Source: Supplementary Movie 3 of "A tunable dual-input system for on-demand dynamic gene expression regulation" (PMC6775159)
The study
The authors add a destabilising domain (DD) to a Tet-On system in mammalian cells. Doxycycline (Doxy) turns on transcription; trimethoprim (TMP) stabilises the DD-fused protein. They test computer-run feedback control of protein level.

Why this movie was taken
It is a set-point experiment with both drugs as the input. Mouse embryonic stem cells (EF1a-rtTA_TRE3G-DDmCherry), pre-treated with Doxy/TMP, sit in a microfluidic chip. After 120 min of calibration in Doxy/TMP (time -120 to 0), a relay controller gives Doxy (1000 ng/mL) plus TMP (100 nM) when measured fluorescence is below the reference, and plain medium when above. Top left: transmitted-light image (unlabelled, looks like phase contrast). Top right: fluorescence image (DDmCherry) with clock. Middle plot: cell fluorescence (red), normalised to the calibration average, and reference (blue, 0.5). Bottom plot: input (black; 1 presumably Doxy/TMP, 0 plain medium). One frame per 60 min, -120 to 1260 min. No scale bar.

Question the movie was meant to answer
How does DDmCherry fluorescence behave relative to the set-point when Doxy and TMP are switched together?

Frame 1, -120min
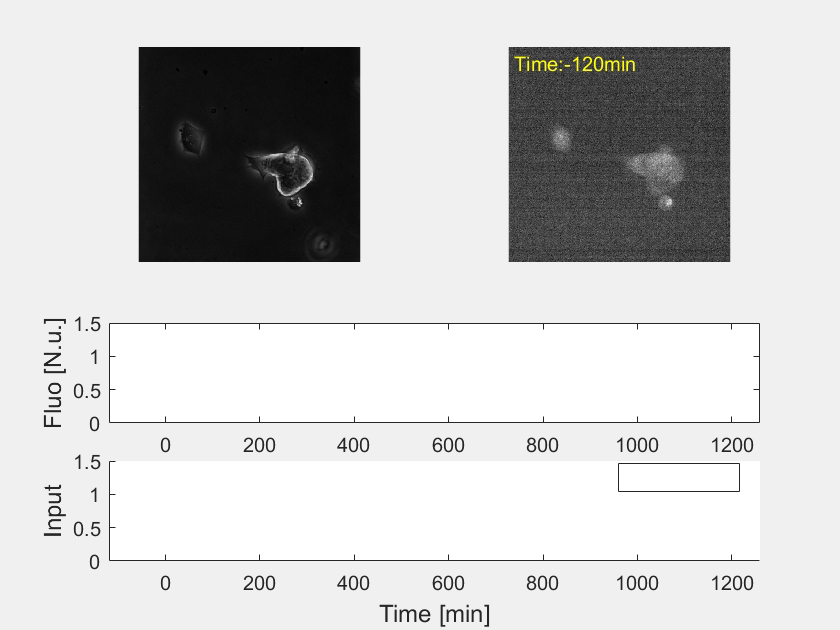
These mouse embryonic stem cells carry a reporter with two locks. The EF1a promoter keeps rtTA constantly supplied; Doxy lets rtTA bind TRE3G and drive DDmCherry transcription. The translated protein carries a destabilising domain which, in TMP-responsive designs known from other work, is a mutant bacterial DHFR that the proteasome destroys unless TMP binds and stabilises its fold (PMC12455562). Doxy therefore sets how fast the protein is made, and TMP how long it survives. Withdrawing both should stop new synthesis, with some lag while rtTA releases Doxy and mRNA decays, and speed removal of existing protein. The experiment asks whether switching both drugs together can hold DDmCherry at half its calibration level.

The cells are now at the start of calibration, and their pre-treatment has left the reporter on, though not equally. DDmCherry fills most of the compact colony, including the side that is spreading flat, and a separate cell, but the colony's bulge next to a rounded body is clearly dimmer. That bulge looks as compact as the rest, so its cells probably carry less DDmCherry. The rounded body is brightest, and its signal comes from its granular, refractile half; it is probably a dying cell or debris, whose signal may be trapped protein or autofluorescence. The tight, bright-edged colony fits cohesive stem cells. Both plots are empty, so no response has yet been measured.

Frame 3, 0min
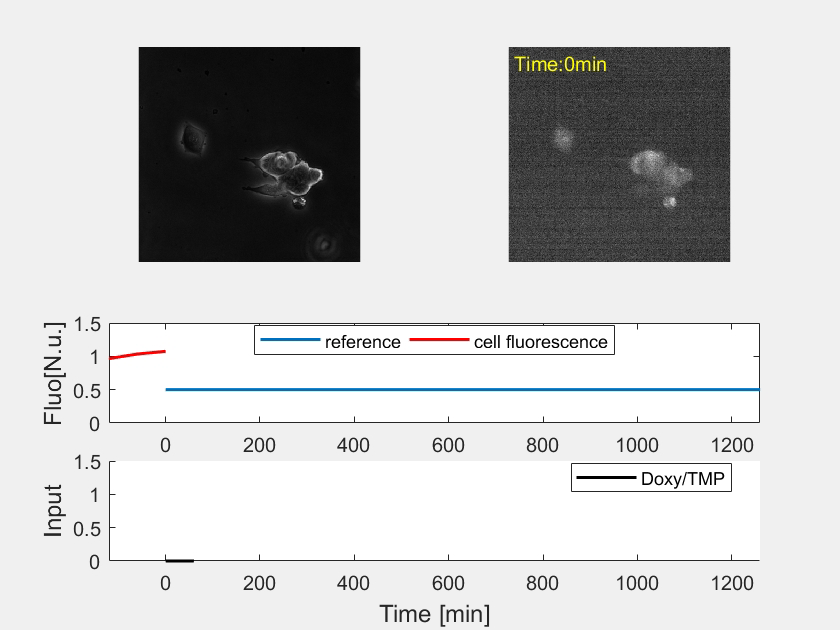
With both drugs present, the cells have kept DDmCherry near a plateau: making and stabilising the protein roughly balances its degradation and its dilution by growth. The trace drifts up only from about 0.97 to 1.08, so synthesis may still slightly outpace loss. Colony reshaping could add to this by stacking more cell thickness in the light path, and three points cannot separate the two.

The colony is motile and loosely remodelling. Its smooth dome has become lobed by -60 min, and a flat cell now spreads out on the side where the dim bulge lay, ending by 0 min in a long, thin process. This cell is nearly dark while the rounded lobes above it stay bright. Thin cytoplasm could explain part of that, but the region was dim before it flattened, so the cells probably differ in how strongly they express the reporter even at full induction. The bright body beside the colony has stayed small and round for two hours, which makes a dividing cell unlikely and a dying cell or debris more likely.

Measured DDmCherry is about twice the 0.5 reference, so the controller now selects plain medium (input 0). Withdrawal is only beginning, so no decay is visible yet.

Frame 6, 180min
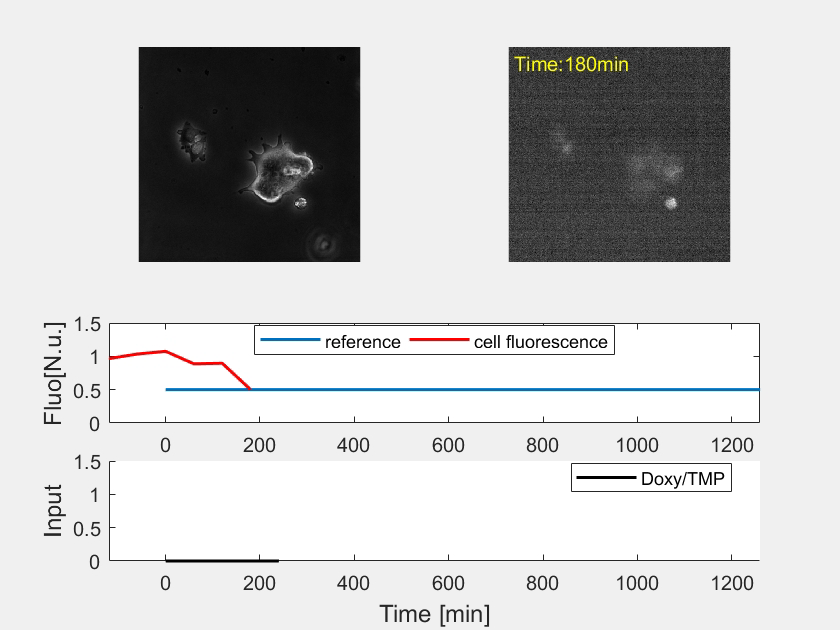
Without either drug, the cells are clearing DDmCherry, and the trace falls from about 1.08 to the 0.5 reference in 180 min. The loss is mostly real: summed over the whole colony, which removes thinning and growth dilution, the signal falls by nearly half. Proteasomal destruction of the unstabilised protein, with synthesis winding down, probably does most of it. In companion experiments that withdrew only Doxy or only TMP, the level was still above 1 at 180 min, so this speed probably needs both losses together. The trace pauses at 0.89 from 60 to 120 min, yet the colony visibly dims over that hour, so the pause is probably not the cells holding their level. The colony also changes from stacked lobes to a flatter, spiky-edged sheet about a third larger, which lowers signal per area and deepens the fall.

The separate cell probably divided: it rounds up at 120 min, still bright, then by 180 min two bodies lie within a spreading, spiky outline, with two faint fluorescent spots. The bright body beside the colony does not fade, which argues against a weaker lamp or lost focus and supports dead material or autofluorescence.

The input is still 0, so measured fluorescence has reached the reference but apparently not crossed below it.

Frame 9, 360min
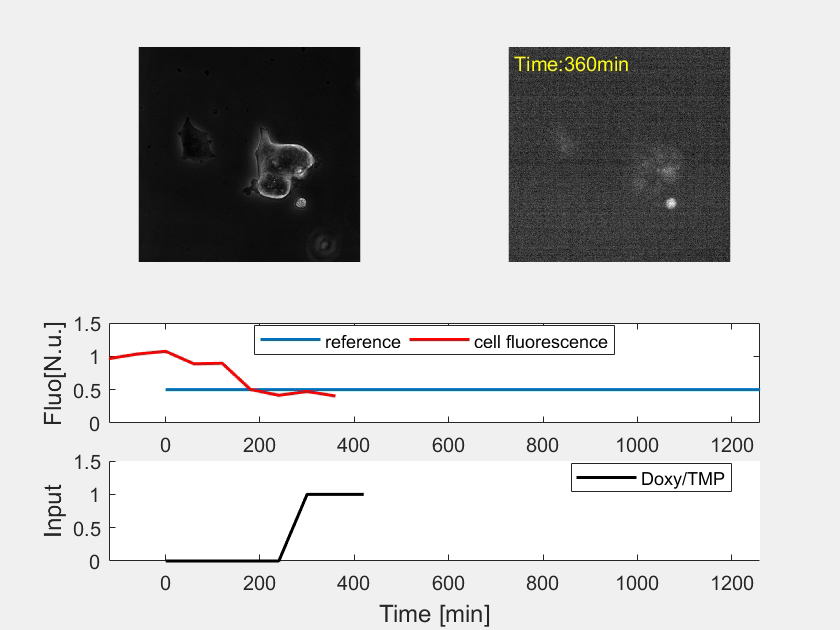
The cells have undershot the set-point and, although both drugs are back, have not yet rebuilt DDmCherry. The trace dips to about 0.42 at 240 min, and the controller answers with Doxy/TMP, plotted as 1 from 300 min. The rise to 0.47 and return to 0.41 is too small to call a response. A lag is expected: TMP can rescue only protein that exists or is being made, and after hours without Doxy the mRNA pool is probably low. rtTA must rebind TRE3G, mRNA must accumulate, and new mCherry must mature before it glows. Slower loss since 180 min could reflect a nearly exhausted pool, residual background or early stabilisation.

The colony has drawn in most of its spikes and bulged into bright-edged lobes. Its signal has not rebounded with this rounding, so the low level reflects missing protein more than thin cells. The separate cell's division gains support: at 240 min two flat lobes lie side by side across a narrow seam, and by 300-360 min they have spread together into one nearly dark patch, as respreading daughters would.

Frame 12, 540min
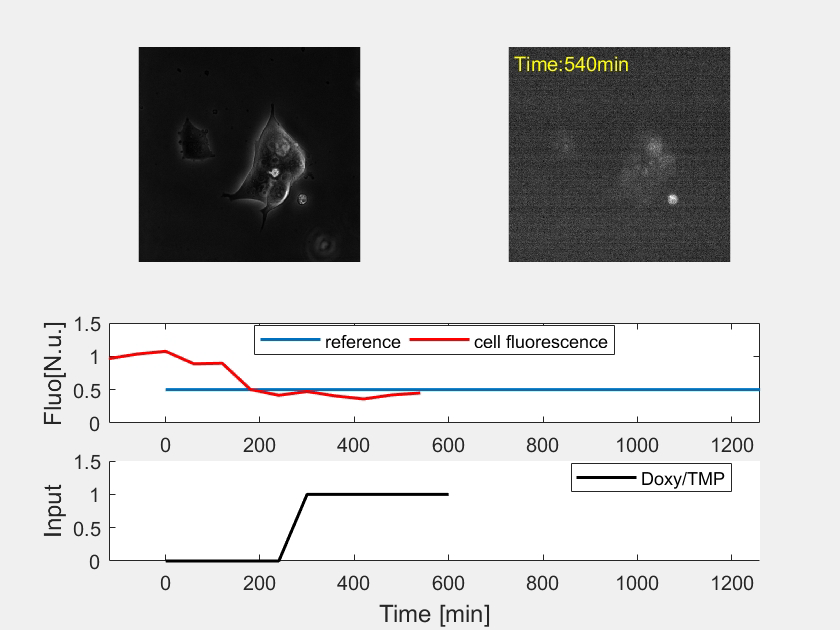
The cells are probably starting to rebuild DDmCherry, but slowly. The trace keeps falling to about 0.36 at 420 min, then rises to 0.42 and 0.45 at 540 min, still below the reference, so Doxy/TMP stays on. The low point comes 2-3 h after the drugs return, a delay that fits transcription, mRNA build-up and mCherry maturation having to restart. TMP can protect each new protein, but cannot replace that missing synthesis. The gain of 0.09 is only slightly larger than earlier fluctuations, so it remains provisional.

Meanwhile the colony merges its lobes into a flatter sheet anchored by long, tapering processes. Spreading should lower signal per area, so it does not readily explain the rise, although a rounded cell or cluster in the upper colony coincides with the brightest patch at 480 min and adds local thickness. By 540 min it looks less refractile, and signal extends through more of the colony. A new small refractile body in the colony has no distinct fluorescent peak; it could be a rounding cell or a dying one. The separate patch stays flat and faint, with no clear recovery.

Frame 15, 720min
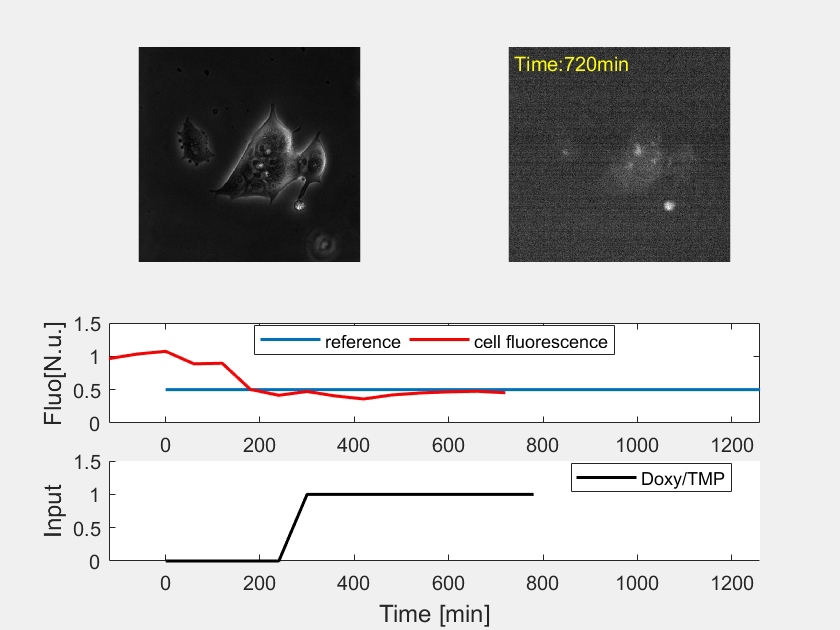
The cells have kept their small DDmCherry recovery, but per unit area they have not extended it: the trace creeps from 0.45 to about 0.47 at 660 min and is 0.46 at 720 min. Doxy/TMP has been on for 7-8 h, yet this is less than half the level the same drugs sustained during calibration.

Spreading hides much of the recovery. Since 540 min the colony's footprint has grown by more than a third, and its summed signal has risen by about half, back to roughly the calibration total. The cells are therefore probably making and keeping DDmCherry steadily while growth and flattening spread it over more area. Extra autofluorescence from the added area may contribute, and slow or patchy TRE3G reactivation remains possible.

The bulging side of the colony becomes a lobe by 660 min, then crawls outward on a narrow bridge, sending a process to the bright body. The lobe carries diffuse signal about half as strong as the main sheet. Small bright spots in the sheet partly match refractile bodies, so debris or autofluorescence may contribute there. The separate patch stays dim, with one faint spot, and gains small knobs along its edge, possibly blebs or retracting protrusions.

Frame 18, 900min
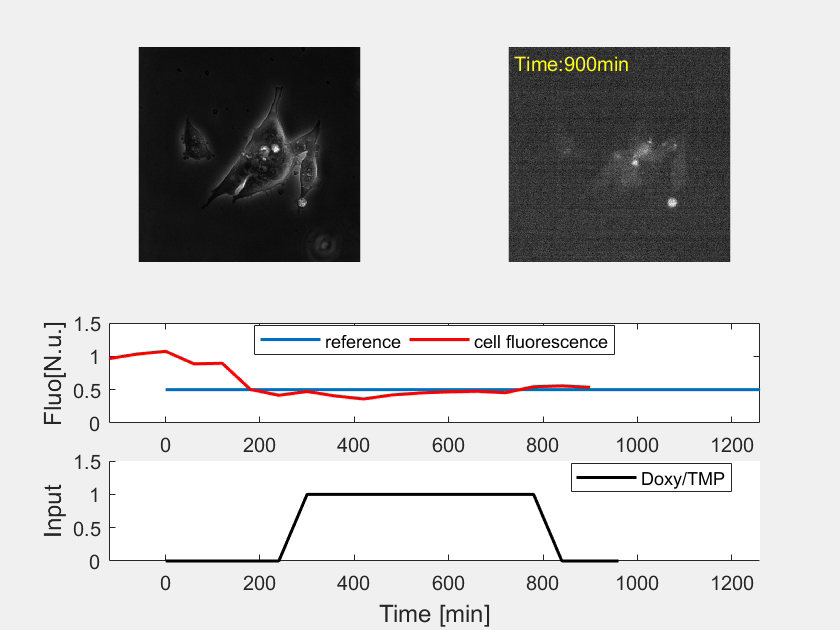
The cells have finally rebuilt enough DDmCherry to cross the set-point, about 7-9 h after Doxy/TMP returned. The trace steps from 0.46 to about 0.54 at 780 min, and signal rises through the main sheet while the colony's area stays the same. No obvious cell rounding accompanies this step, so renewed synthesis with TMP protection is the likelier cause, although the step is small.

The controller then returns plain medium (plotted as 0 from 840 min), yet the signal holds at 0.56 and 0.54. Unlike at the first withdrawal, the colony itself also shows no clear dimming in this time. After hours of rising induction, its leftover mRNA and maturing mCherry probably offset early degradation.

The cells are also rearranging. By 840 min one cell rounds in the main sheet and another beside the bridge; by 900 min the first is replaced by two adjacent refractile bodies, suggesting division, though death is possible. Signal is now concentrated around these bodies while the colony extends longer processes. The outgrowth starts to divide in two: a narrow, bright-edged gap opens between an arm that stays close to the sheet and the lobe that reaches the bright body. The separate patch loses some knobs, but stays dim.

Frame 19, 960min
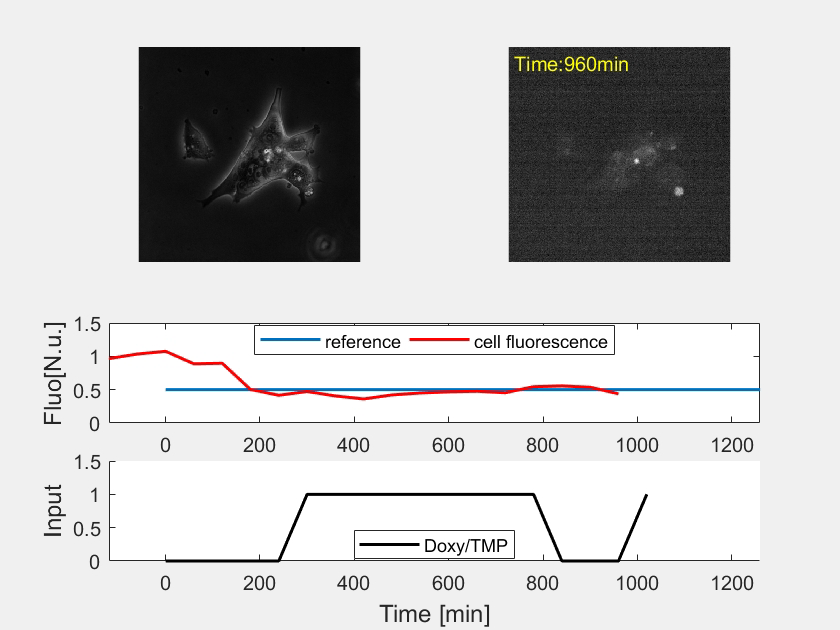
The cells are now losing DDmCherry faster than they replace it: the trace drops from 0.54 to about 0.44, back below the set-point, after roughly 2-3 h in plain medium. The loss is mostly real, because the colony's summed signal falls by nearly a fifth while its area barely changes. This fits leftover mRNA and maturing mCherry sustaining the signal for the first hour or two, until synthesis wanes and proteasomal removal of unprotected protein shows. The diffuse signal dims across the main sheet, while a compact spot there and the bright body persist, so these probably do not report regulated DDmCherry.

Shape may add a little to the drop, since the refractile pair breaks up into smaller refractile clumps and granules; this favours death or debris over division. The gap within the outgrowth widens, so the arm and the lobe now join the sheet separately, the lobe by its own broad bridge and with the bright body drawn along its edge. They are probably two cells, or two small groups, pulling apart.

The controller has reselected Doxy/TMP, plotted as 1 at 1020 min; no response is visible yet.

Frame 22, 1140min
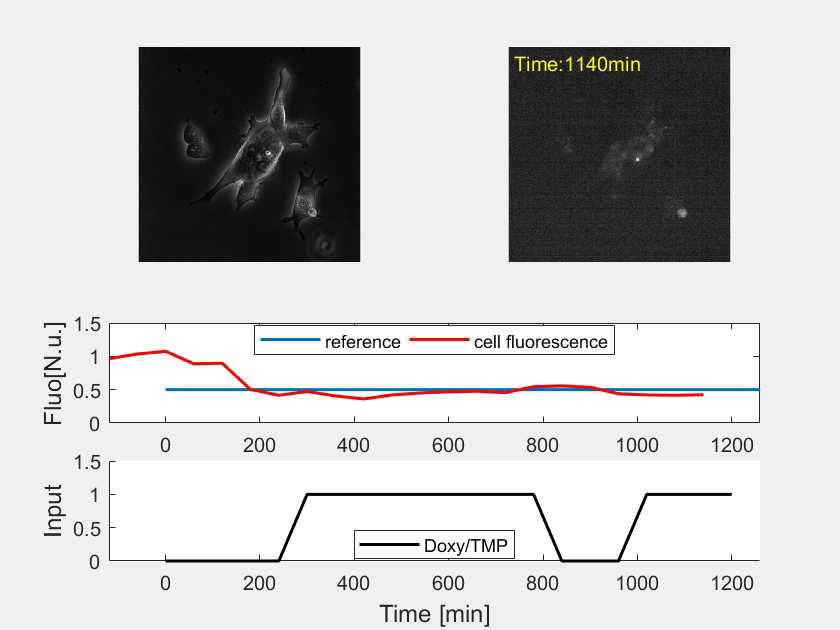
The cells have stopped losing DDmCherry but are not yet visibly rebuilding it. After Doxy/TMP returns, the trace eases from 0.44 to about 0.41 at 1080 min and is 0.42 at 1140 min. TMP probably protects the little protein still being made while Doxy-driven mRNA builds up again, a lag like that of the first restart. A residual background could also create this floor, so the halt alone does not prove stabilisation.

The colony is splitting as its cells migrate. The lobe stretches away on a thin tether by 1080 min and separates by 1140 min, while the neighbouring arm stays with the main colony. The bright body travels with the lobe, attached or engulfed. The lobe itself keeps a faint but clear diffuse signal, so its cells have not lost the reporter; it is dimmer than the brightest parts of the colony, perhaps because its cytoplasm is thin or its expression lower. The main colony narrows and keeps its faint signal without a clear gain. The separate patch rounds into two adjoining lobes, supporting the idea that it contains two cells.

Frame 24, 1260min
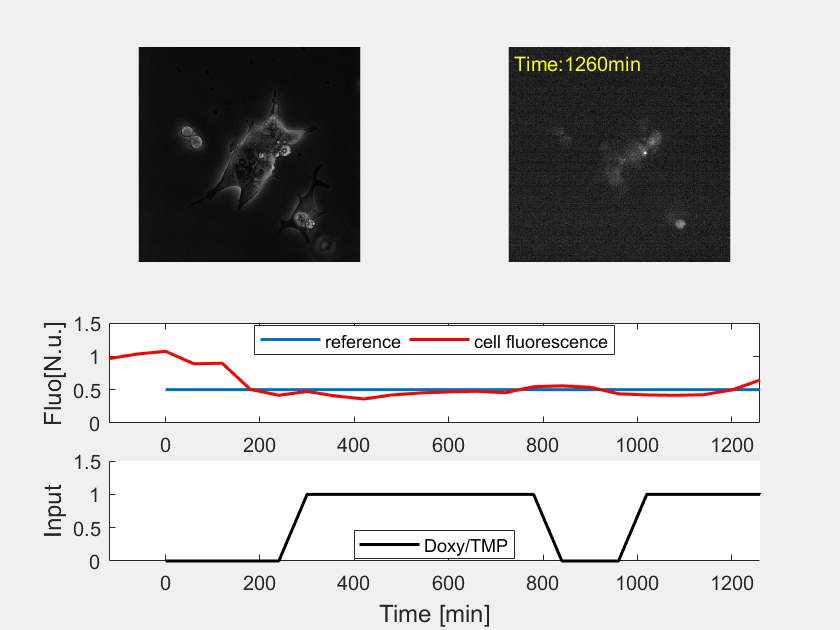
The cells are now rebuilding DDmCherry and overshooting the set-point: the trace climbs from 0.42 to about 0.50 at 1200 min and 0.64 at 1260 min, its steepest rise in the movie. They reach the reference 3-4 h after Doxy/TMP returns, against 7-9 h the first time. The shorter drug-free spell probably left more mRNA to build on. The colony is also no longer expanding, whereas during the first recovery its area grew by more than half, so this time new protein is not thinned out as it is made.

The gain is patchy. Rounded bodies gather along one edge of the compacting colony beside the brightest signal, where thickness may inflate it; a second patch toward the opposite end also strengthens, favouring some real synthesis. At least half of the colony's area has not clearly brightened, so cells probably differ in how strongly they respond. The colony withdraws its long process. The separate pair rounds into two small spheres with faint signal, perhaps dividing, detaching or dying. The lobe briefly reaches back to the colony, then withdraws, dim except around its cell body.

Switching both drugs thus holds DDmCherry near the set-point after the initial fall, roughly 0.36-0.64, with slow swings set by cellular delays. The movie ends before any response to this last overshoot.

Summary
These stem cells make DDmCherry only when Doxy lets rtTA drive TRE3G, and keep it when TMP shields the destabilising domain from, probably, proteasomal destruction. With both drugs present they held a plateau near 1 (-120 to 0 min). In plain medium DDmCherry fell from 1.08 to 0.5 by 180 min. The signal summed over the colony fell by nearly half, so real loss, not only thinning or dilution, drove the drop; the trace's pause at 60-120 min was not matched by the colony, which kept dimming. After Doxy/TMP was reselected at about 240 min, signal still drifted to 0.36 at 420 min, then recovered slowly and crossed the reference between 720 and 780 min. Over that recovery the colony's area grew by more than half and its summed signal more than doubled, so spreading and growth hid much of the new protein. During the second withdrawal it stayed near 0.55, then dropped to 0.44 at 960 min. With the drugs back again it settled near 0.41, then climbed to 0.64 by 1260 min. Decay and rebuilding of mRNA probably cause most of these delays, with mCherry maturation adding some. Meanwhile the compact colony spread, sent out processes and shed a lobe.

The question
Switching the drugs together brings DDmCherry down to the set-point and keeps it nearby, with slow swings of about 0.36-0.64. Clearance takes about 180 min; recovery takes 7-9 h the first time and 3-4 h the second. The plot shows this clearly at 180, 420, 780, 960 and 1260 min. Alone, the movie answers the question only partly: it follows one small field and ends during an overshoot. The companion movies help. With the same two-drug input, another colony fell smoothly to 0.47 by 180 min. When only Doxy was switched with TMP always present, or only TMP with Doxy always present, the level never reached 0.5 within 1260 min (lowest about 0.6). When TMP was never given, switching Doxy alone did hold the set-point, swinging about 0.41-0.70. Removing new synthesis while leaving the protein unstabilised therefore seems to be what makes control possible, though each movie follows only a small field. Shape changes, residual background and the persistent bright body could distort the level; an average that includes that body follows the plotted trace closely.

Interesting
First, the colony changes from a smooth dome (-120 min) to a spread, spiky sheet (720-1260 min), roughly doubling its area. The cells could be leaving naive pluripotency, or responding to adhesion, flow or the drugs. The shape change is clear; its cause is uncertain. Nanog or Rex1 reporters, with constant-drug and no-drug controls, would test this.

Second, the cells differ in signal. One bulge of the colony is dim at -120 min despite full induction, and the detached lobe, still faintly fluorescent at 1140 min, and the separate pair are dim at 1260 min while parts of the main colony brighten. TRE3G may be silenced or rtTA may vary between cells, but thin cytoplasm could also explain it. Confidence is moderate. A constitutive second fluorophore for ratio imaging, plus single-cell mRNA FISH, would distinguish these.

Third, the bright body stays fluorescent through both withdrawals and travels with the lobe. It may be a dying cell or debris, attached or engulfed by living neighbours. Its persistence is clear; engulfment is a guess. A death dye, a membrane label and confocal sections would test it, and reporter-free cells would reveal autofluorescence.

